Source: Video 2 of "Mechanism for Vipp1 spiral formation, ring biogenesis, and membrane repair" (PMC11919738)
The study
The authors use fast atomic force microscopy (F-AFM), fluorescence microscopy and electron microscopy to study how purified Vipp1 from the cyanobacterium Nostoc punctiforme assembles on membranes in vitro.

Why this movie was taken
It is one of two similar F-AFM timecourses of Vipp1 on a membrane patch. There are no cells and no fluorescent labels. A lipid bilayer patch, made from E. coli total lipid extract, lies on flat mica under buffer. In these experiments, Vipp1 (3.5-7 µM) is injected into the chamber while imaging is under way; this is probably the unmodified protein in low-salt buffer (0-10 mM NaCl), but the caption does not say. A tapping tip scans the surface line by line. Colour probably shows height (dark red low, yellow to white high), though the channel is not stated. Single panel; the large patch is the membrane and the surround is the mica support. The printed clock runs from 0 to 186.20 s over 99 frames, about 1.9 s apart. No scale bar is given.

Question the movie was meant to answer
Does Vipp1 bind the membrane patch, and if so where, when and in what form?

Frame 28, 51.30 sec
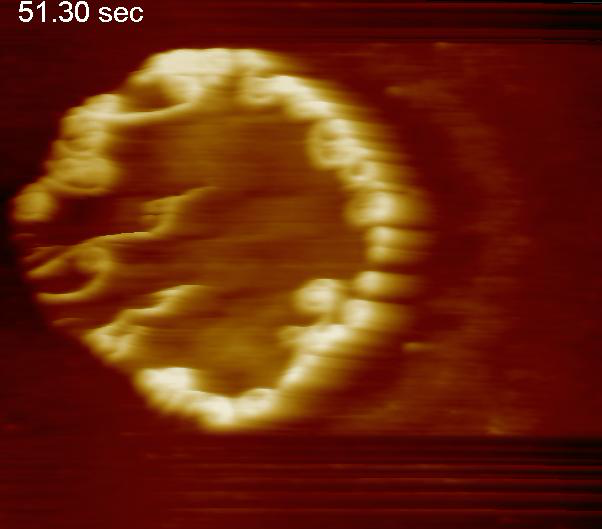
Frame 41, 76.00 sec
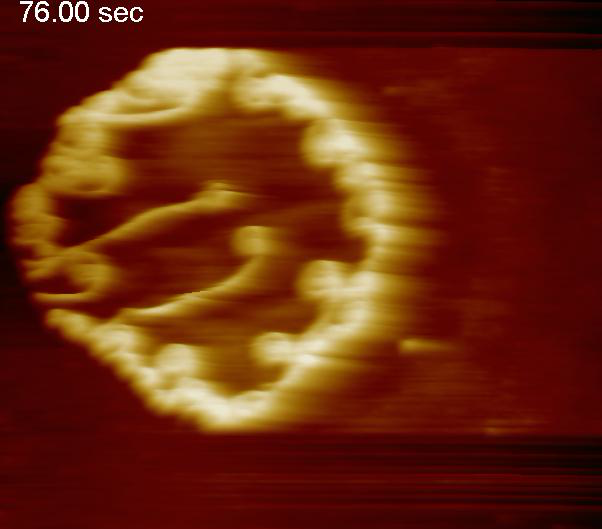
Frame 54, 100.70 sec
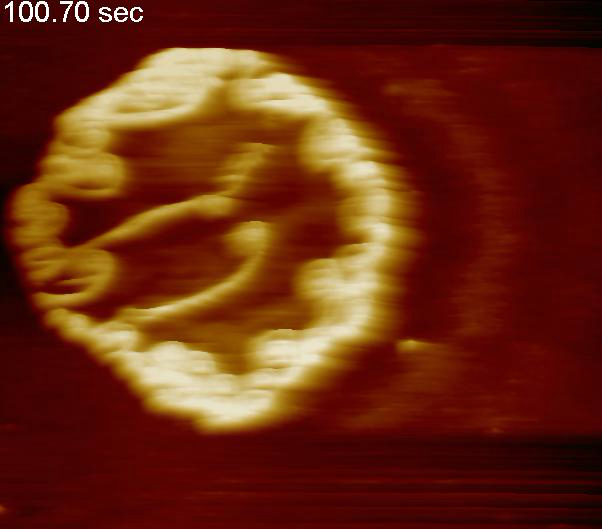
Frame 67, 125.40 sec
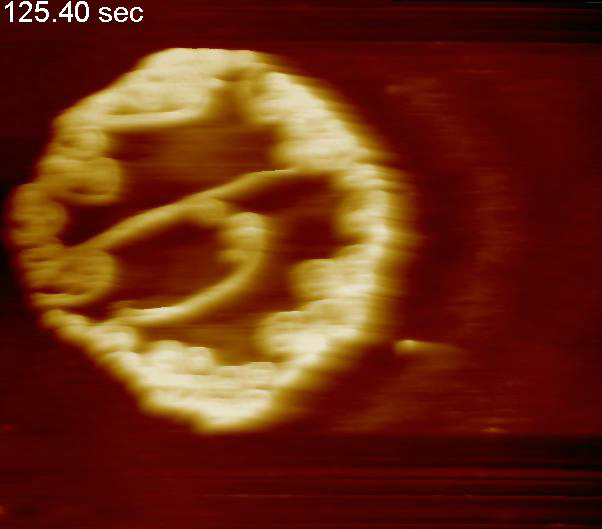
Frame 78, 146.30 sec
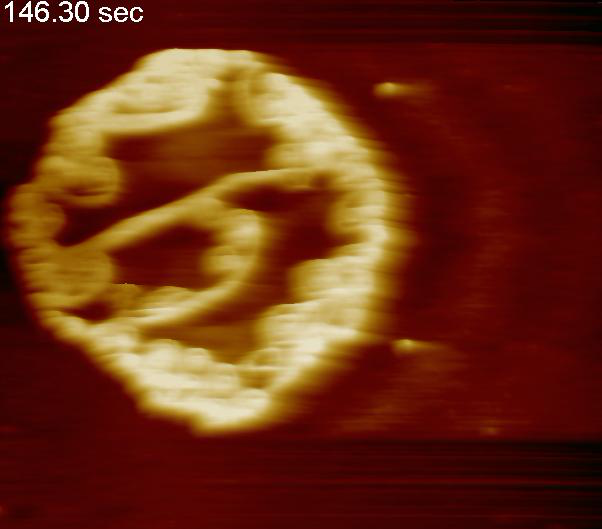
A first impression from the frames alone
A second strand leaves the side of an existing filament, then becomes a bridge as thick as its parent. Seen: faint broken material appears near the stalled end at 83.60 s. From about 91 s it leaves the shaft's upper side just short of the blunt end, which stays as a side bulge. It stands off steeply at 100.70 s, reaches the rim by about 104.50 s, then straightens and thickens. Inference: this looks like side-on templating or branching, not simple end addition. It would let a stalled polymer restart and build a network. Alternatives are a hidden second strand sliding forward or peeling off, a captured preformed fragment, or tip drag.

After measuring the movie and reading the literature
Side strand leaves filament and bridges the patch
In one event on one membrane patch, a thin strand of the bacterial protein Vipp1 leaves the side of an older filament near its stalled end, waits about 20 seconds, then reaches the far rim and thickens, which fits the alongside growth and branching the authors already describe.

What is missing comes first. Individual strands cannot be counted here, because a 13 nm filament spans about two native pixels, and there is no label to show where new protein adds. The cause of this event is therefore inferred, and it is one event on one patch.

What is seen is clear. A filament growing from the left rim stalls around frame 33 with a blunt end in mid-patch. A faint lobe appears above that end at frames 43-45; by frames 46-49 it is a thin strand leaving the shaft's side, while the old end remains below as a bulge. The stub stays short and ragged until frame 53, reaches the right rim at frames 55-56, straightens and thickens. Display levels are steady. The first reader overstated one point: the bridge reaches its parent's peak level only from about frame 76 and stays narrower throughout, 19 against 24 pixels near the end.

Where does the strand come from? The measurements point both ways. The shaft near the root lost about a quarter of its cross-section before and while the lobe emerged, and the lobe came before any thickening. Both favour a strand splitting off. But as the bridge formed, the shaft gained 46-75%, against 25-38% in a neighbouring filament and a spiral. Fixed material sliding forward cannot give that, assuming grey level tracks height. Shaft thickening also tends to run from root to fork, but mostly close to the fork, and the comparison filament is too noisy to make this decisive. Growth alongside, perhaps started by splitting, is the best account at 0.55. Local side nucleation is not excluded. The tip moves the loose stub and may have helped it across, but cannot explain a bridge that lasts over 80 seconds.

The paper already reports the kind of behaviour: filaments split, nascent ones grow alongside established ones, and sheets branch. Extended Data Fig. 1c shows a strand leaving a filament's side and curling into a spiral. Fig. 2c and the source screenshots show this patch before and after the bridge, skipping the event. In two other movies, none shows a bridge from a stalled end, and one shows growth beside an older filament. Septins template paired filaments in similar experiments.

What is left as new is a single example in which a branch passes a stalled end and joins opposite rims. It illustrates a reported behaviour and does not establish a new mechanism.

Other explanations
1) Splitting or peeling of a strand already in the shaft (probability 0.27, raised). For: the proximal shaft lost 26% before and as the lobe emerged, the first reader's own refuting sign; the lobe came before thickening; the paper says filaments sometimes split. Against: the loss began before the lobe; the distal shaft fell only about 6%; the shaft then gained 46-75% while the bridge formed, so a fixed amount of material cannot make the whole bridge. It may supply the first stub. 2) True side nucleation on the shaft (0.1). For: visible exit is on the side, and the lobe precedes shaft thickening. Against: nothing decisive; strands are unresolved. 3) Captured preformed fragment (0.05). For: protein is in solution. Against: the stub is attached from frame 46 and short for about 15 s. 4) Tip drag or scan artefact alone (0.03). For: ragged stub edges and tails show the tip moves it, and the jump to the rim may be tip-assisted. Against: bridge persists and thickens for over 80 s and is in the separate phase panel at 148.2 s. These probabilities are judgements.

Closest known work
PMC11919738 (source; opened, passages plus figures): nearest. Same protein and behaviour (alongside growth, splitting, branching); its example curls into a spiral; the pause at a stalled end and the straight bridge were not found in what was read. PMC7545167 (septins, high-speed AFM; opened in passages): one filament serves as template for a new paired filament; different protein, no branch-off bridge in those passages. PMC9023468 (Snf7, high-speed AFM; opened in passages): doublets split through breaks in the linking filament; no side strand in those passages. PMC11919686 (Synechocystis Vipp1 carpets, rods; abstract only): no branching filament in the abstract. Left as new: one instance of a branch passing a stalled end to join opposite rims.

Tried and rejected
Display rescaling and repeated frames as the cause: rejected. Pure sliding: the early proximal loss favours it, the later gain does not; kept as a partial rival. Root-to-fork front: trend in the upper filament, but uneven, with a noisy comparison; not used as proof. My first statement that the bridge matches its parent from frame 75 was withdrawn for width; only peak matches. Scale of 2.5 nm/px from the misprinted Fig. 2c bar was replaced by 2.8. Column measures near the rim and spiral were unstable. Automatic end tracking merges with the rim after frame 54.

